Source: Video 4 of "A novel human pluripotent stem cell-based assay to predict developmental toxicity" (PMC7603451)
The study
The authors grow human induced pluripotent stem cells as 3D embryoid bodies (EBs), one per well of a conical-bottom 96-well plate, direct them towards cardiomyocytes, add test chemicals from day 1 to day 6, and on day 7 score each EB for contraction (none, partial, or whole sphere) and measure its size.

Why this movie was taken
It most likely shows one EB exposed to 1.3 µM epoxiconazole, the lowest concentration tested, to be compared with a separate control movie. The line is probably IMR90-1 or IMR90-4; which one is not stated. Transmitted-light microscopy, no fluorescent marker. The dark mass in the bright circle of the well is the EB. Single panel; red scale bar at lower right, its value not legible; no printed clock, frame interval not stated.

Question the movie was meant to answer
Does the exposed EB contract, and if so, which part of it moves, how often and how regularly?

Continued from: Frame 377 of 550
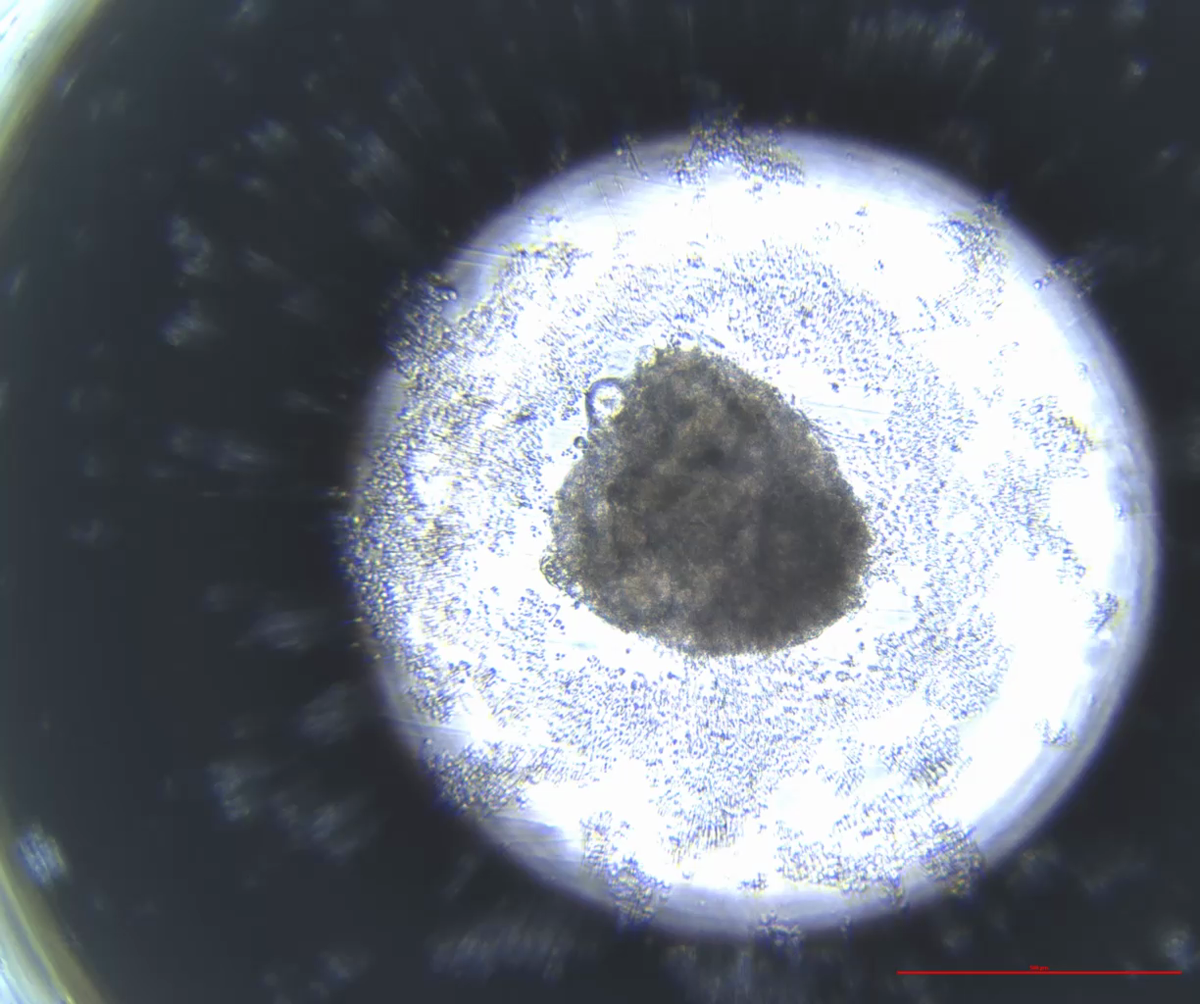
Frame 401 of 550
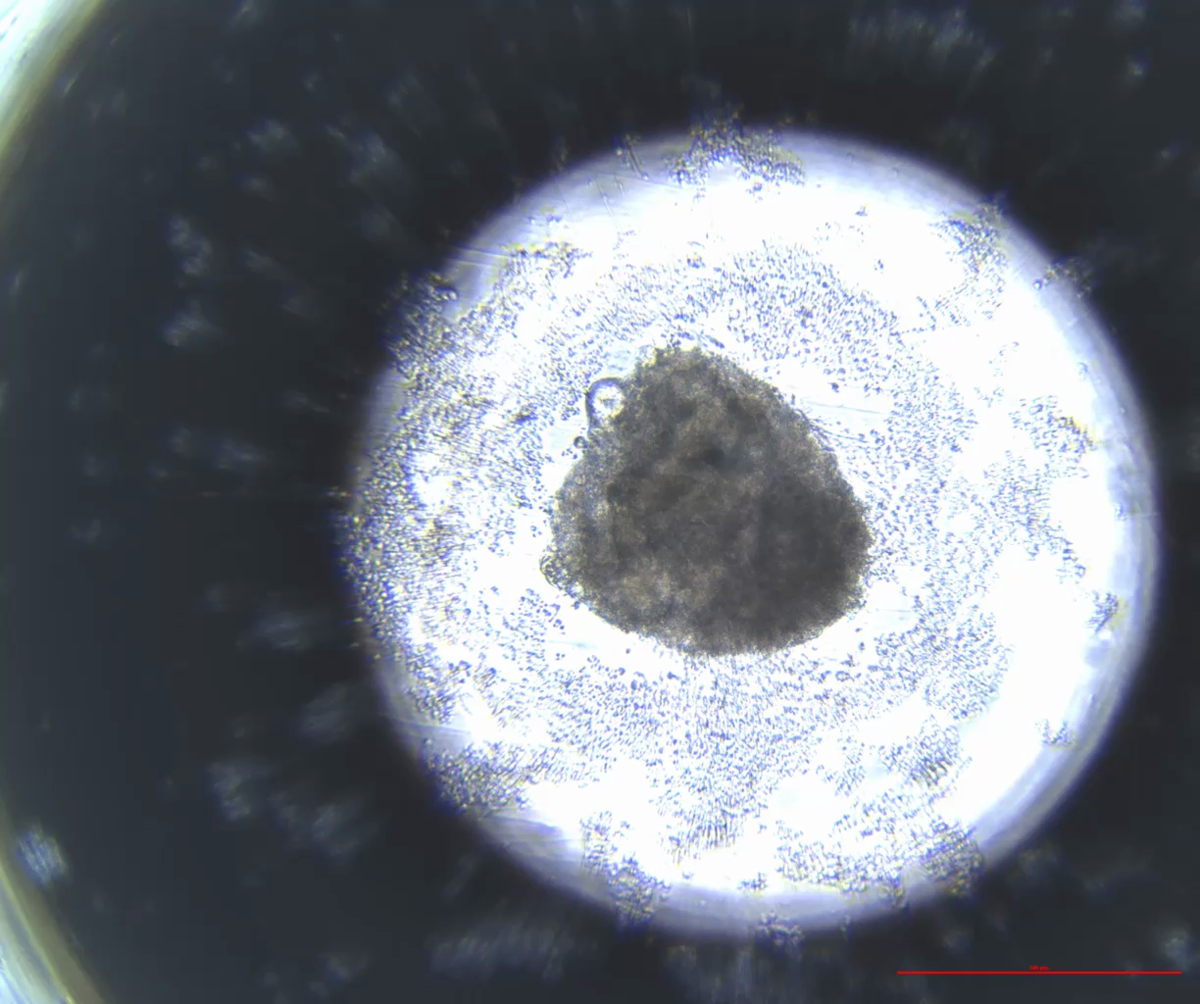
The EB did not visibly change: the vesicle, the small rounded cells at its base, the upper tip and the dark patches in the core keep their positions at every moment compared, so no region shortens and recovers. The small differences lie in the brightness of the surrounding well, not in the tissue.

Nearly three-quarters of the movie has now passed without a visible beat. One further possibility is that contractile cells are present but lack a trigger. Spontaneous beating needs some cells whose membranes depolarise by themselves and enough coupling to drive their neighbours, so cardiomyocytes with working sarcomeres could stay quiet if pacemaking is weak. Electrical pacing could reveal such cells, whereas an EB without cardiomyocytes should stay still. This movie cannot separate the two.

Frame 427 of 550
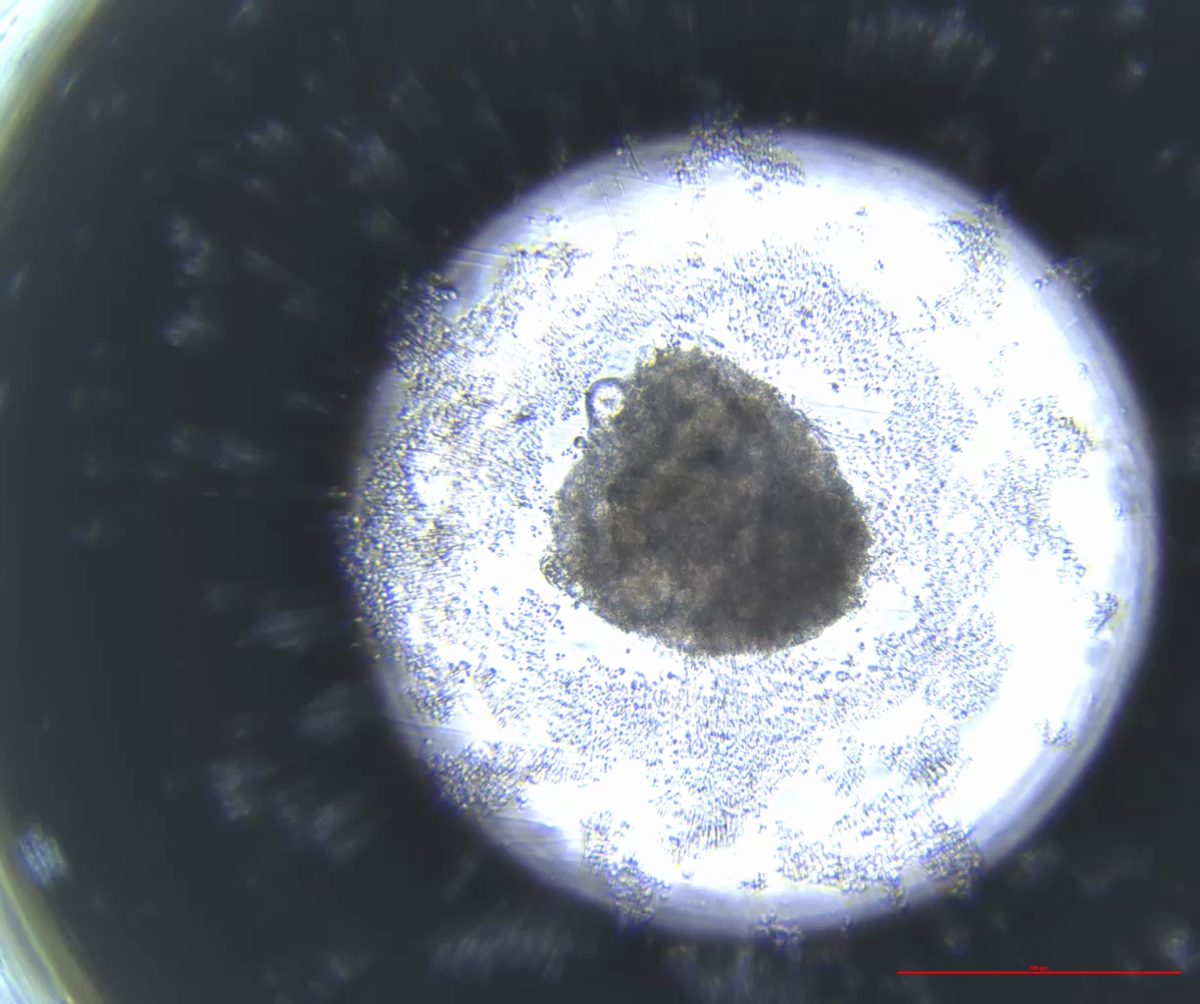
The EB did not visibly change: the vesicle, the small rounded cells at its base, the upper tip and the dark patches in the core keep their positions, so no region shortens and recovers. The faint differences in core texture come without any shift of the margin.

More than three-quarters of the movie has now passed in silence, and no frame so far shows a twitch. In other EBs of the same study a beat lasts roughly 10 to 25 frames and shifts the tissue edge by several micrometres, so neither a regular rhythm nor a single isolated beat of that strength has escaped notice here. What remains possible is contraction that moves the surface by less than about 1 µm, or a small patch buried in the dark core. The cause of the silence, whether epoxiconazole or something else, is no clearer.

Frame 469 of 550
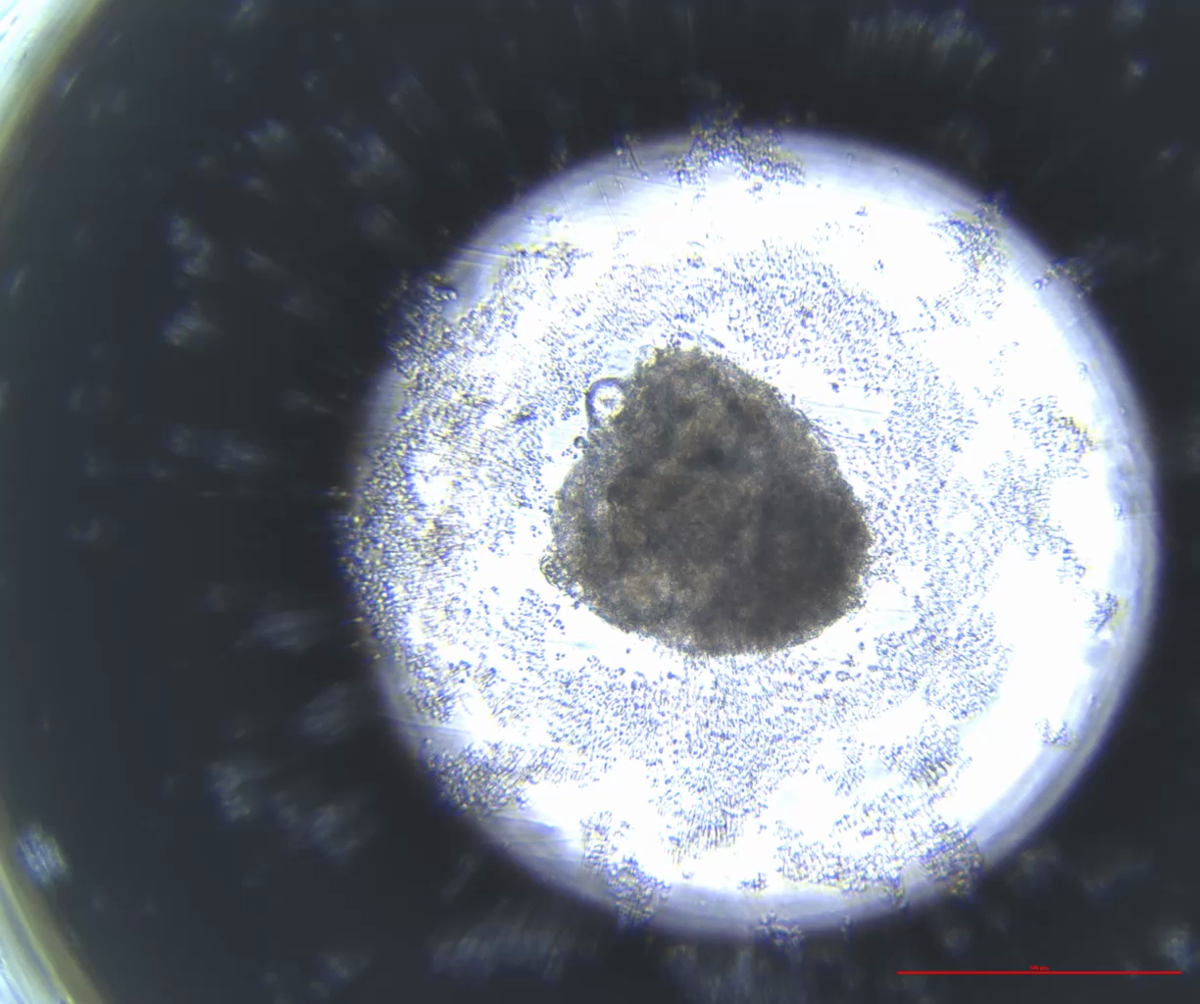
The EB did not visibly change: the vesicle, the small rounded cells at its base, the upper tip and the dark patches in the core keep their positions at every moment compared, so no region shortens and recovers. The core looks slightly smoother, but the margin does not shift with it, so this is not a sign of contraction.

About 85% of the movie has now passed in silence. If it plays at 25 to 30 frames per second, which is not stated, that is roughly 16 to 19 seconds. A pacemaker firing every few seconds, and coupled to enough tissue to move the surface, would probably have shown itself by now. Beats separated by much longer pauses, as in some immature cultures, would need a longer recording to exclude. This strengthens a score of no visible contraction for this one EB, but it still says nothing about why.

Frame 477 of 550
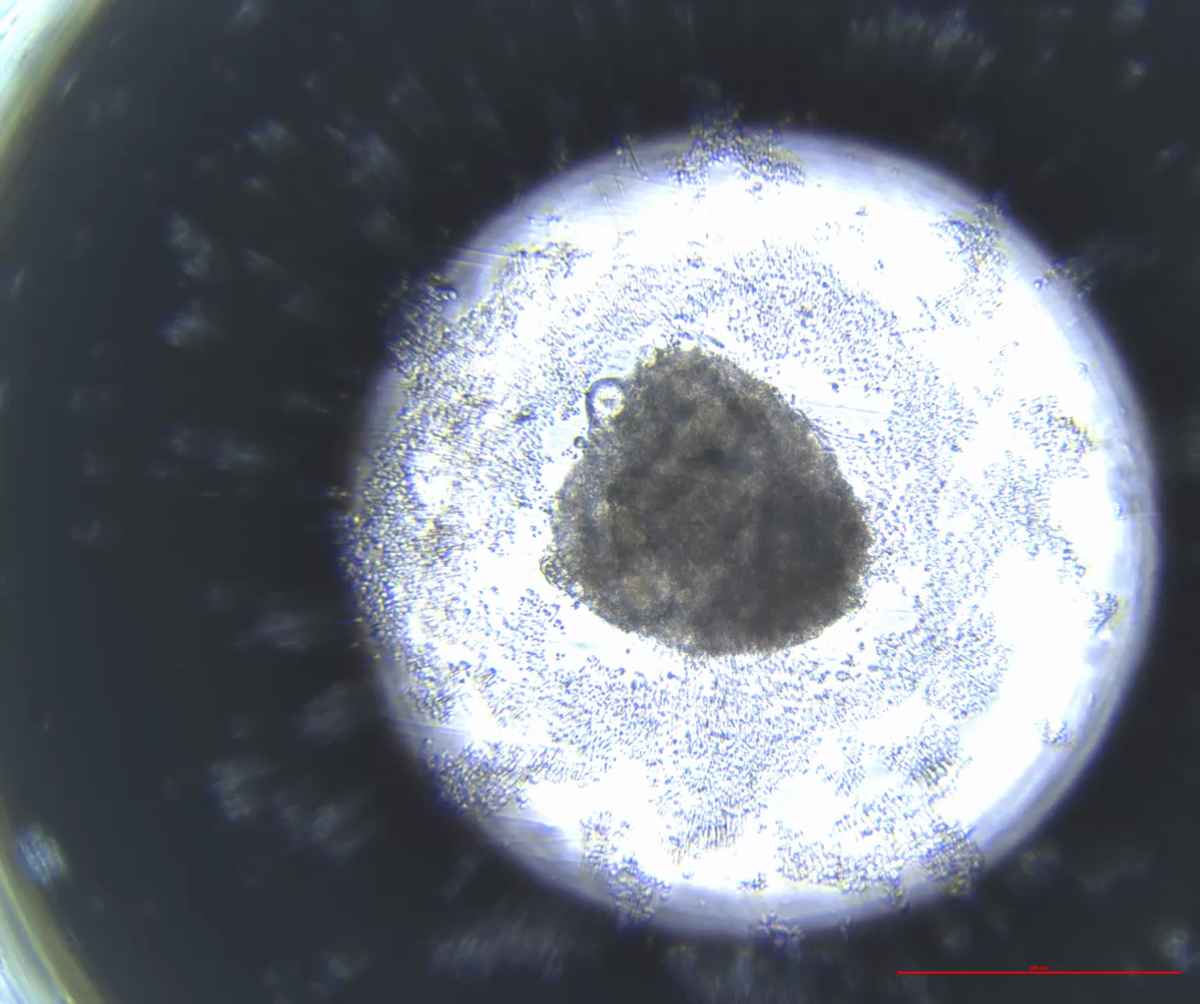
The EB as a whole is nudged slightly during this stretch but does not contract. Around frame 474 its vesicle, upper tip and pale margin shift together by roughly 0.2 µm and are back one frame later, while the bright rim of the well jitters at the same time. Tissue that shortened would draw its parts toward one another and relax over many frames; here they move in one direction at once, so the likelier cause is a small vibration of the plate or the liquid rocking the EB. The core texture sharpens slightly, but nothing moves with it.

The stretch is short, about a third of a second at 25 to 30 frames per second, if that is the real rate. That is less than one cycle of a slowly beating culture, so it adds little about how rarely beats might come. That so small a nudge shows at the margin suggests that a beat pulling on this side would have shown too. The score of no visible contraction stands for now, with its cause still open.

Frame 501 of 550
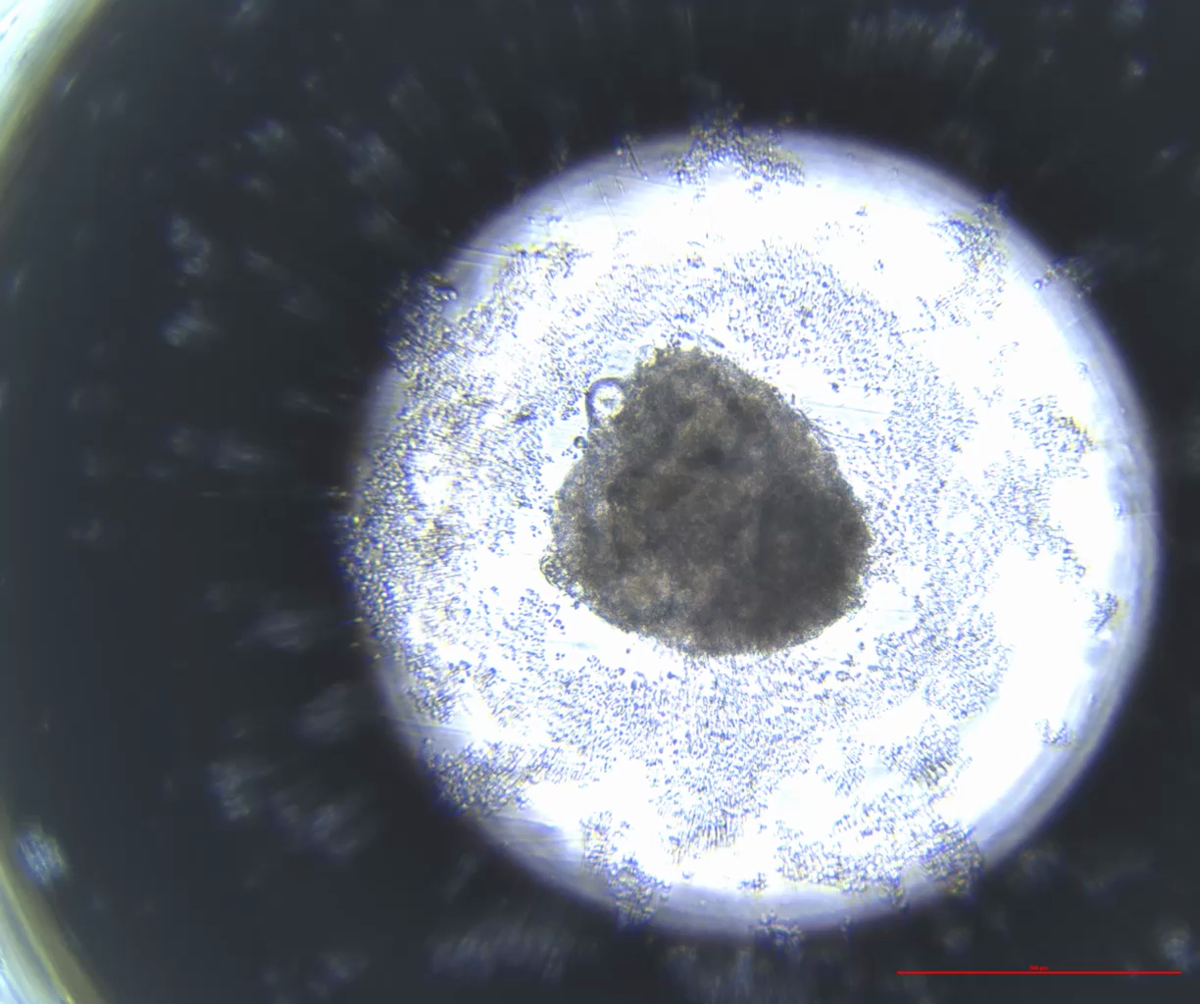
The EB did not visibly change: the clump of rounded cells on its pale margin, the vesicle, the lower edge and the dark patches in the core keep their positions, so no region shortens and recovers.

The whole stretch lasts just under a second at 25 to 30 frames per second, if that is the real rate. Shortening plus relaxation takes 10 frames or more in the other EBs of this study, so a beat here would have spanned a good part of the stretch; none is present, and no earlier stretch holds one either. This makes even an isolated surface-moving beat unlikely for the movie so far. With just over 90% of the movie gone, this EB still scores as non-contracting, and the cause remains open.

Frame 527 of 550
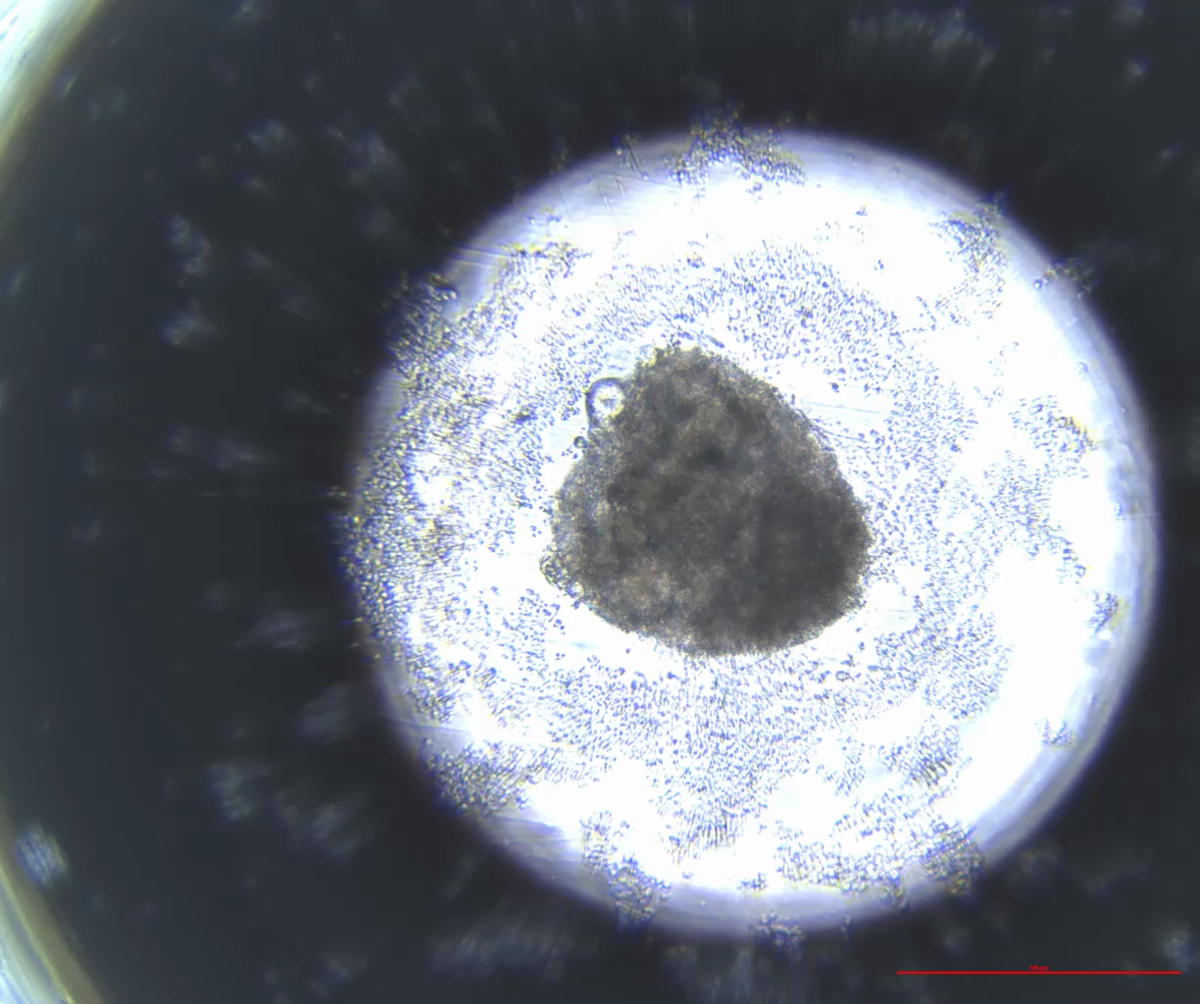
The EB did not visibly change: the clump of rounded cells on its pale margin, the vesicle, the lower edge and the dark patches in the core keep their positions, so no region shortens and recovers. The core texture softens slightly by the end without any shift of the margin, which is more likely compression than movement.

About 96% of the movie has now passed, and the tissue still holds the resting shape it had at the start. For the assay's question, this EB shows neither whole-sphere nor visible partial contraction, so there is no rhythm to measure. It remains only one sphere. One source of variation is how large the aggregate was at the start: in later work with this assay, EBs wider than 500 µm on day 0 all went on to contract, whereas smaller ones were less reliable [PMC11496362]. This EB is only about 500 µm wide now and its starting size is unknown, so a small founding aggregate could explain the silence without any chemical. An effect of epoxiconazole would have to show as a lower beating score across many exposed EBs than across matched controls.

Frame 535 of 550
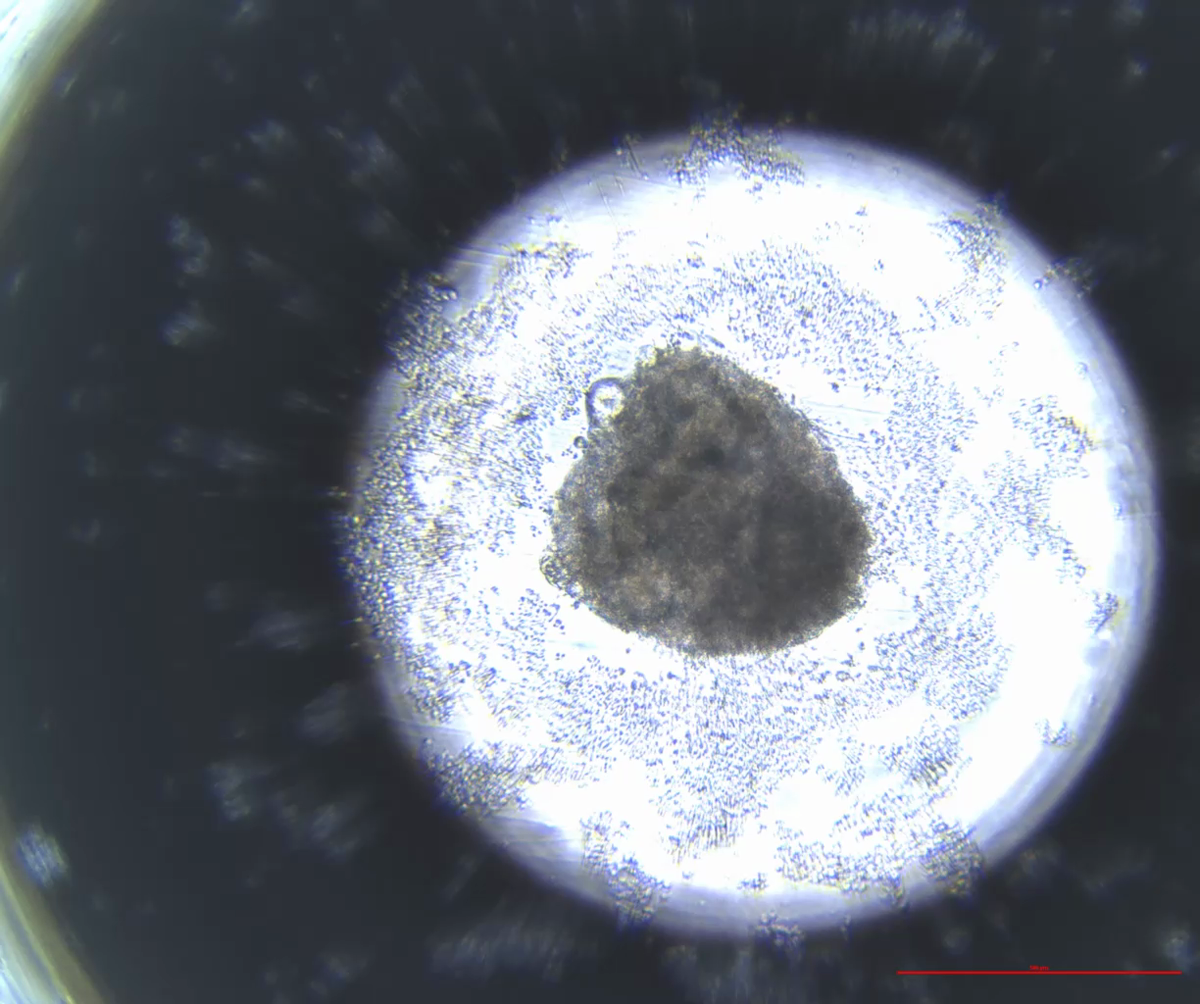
The EB did not visibly change: the vesicle, the small rounded cells at its base, the upper tip and the dark patches in the core keep their positions at every moment compared, so no region is shortening or relaxing. The moments are only one to three frames apart, so a surface-moving twitch in this stretch would probably have been seen. The stretch itself lasts only about a third of a second at 25 to 30 frames per second, if that is the real rate, and adds little about rare beats.

With about 97% of the movie gone, the EB still scores as non-contracting. That score describes mechanical output only: the cells could be electrically silent, firing without effective calcium release, or not cardiac at all. Calcium imaging followed by staining for a sarcomere protein such as cardiac troponin T would help separate these, and matched controls would still be needed to implicate epoxiconazole.

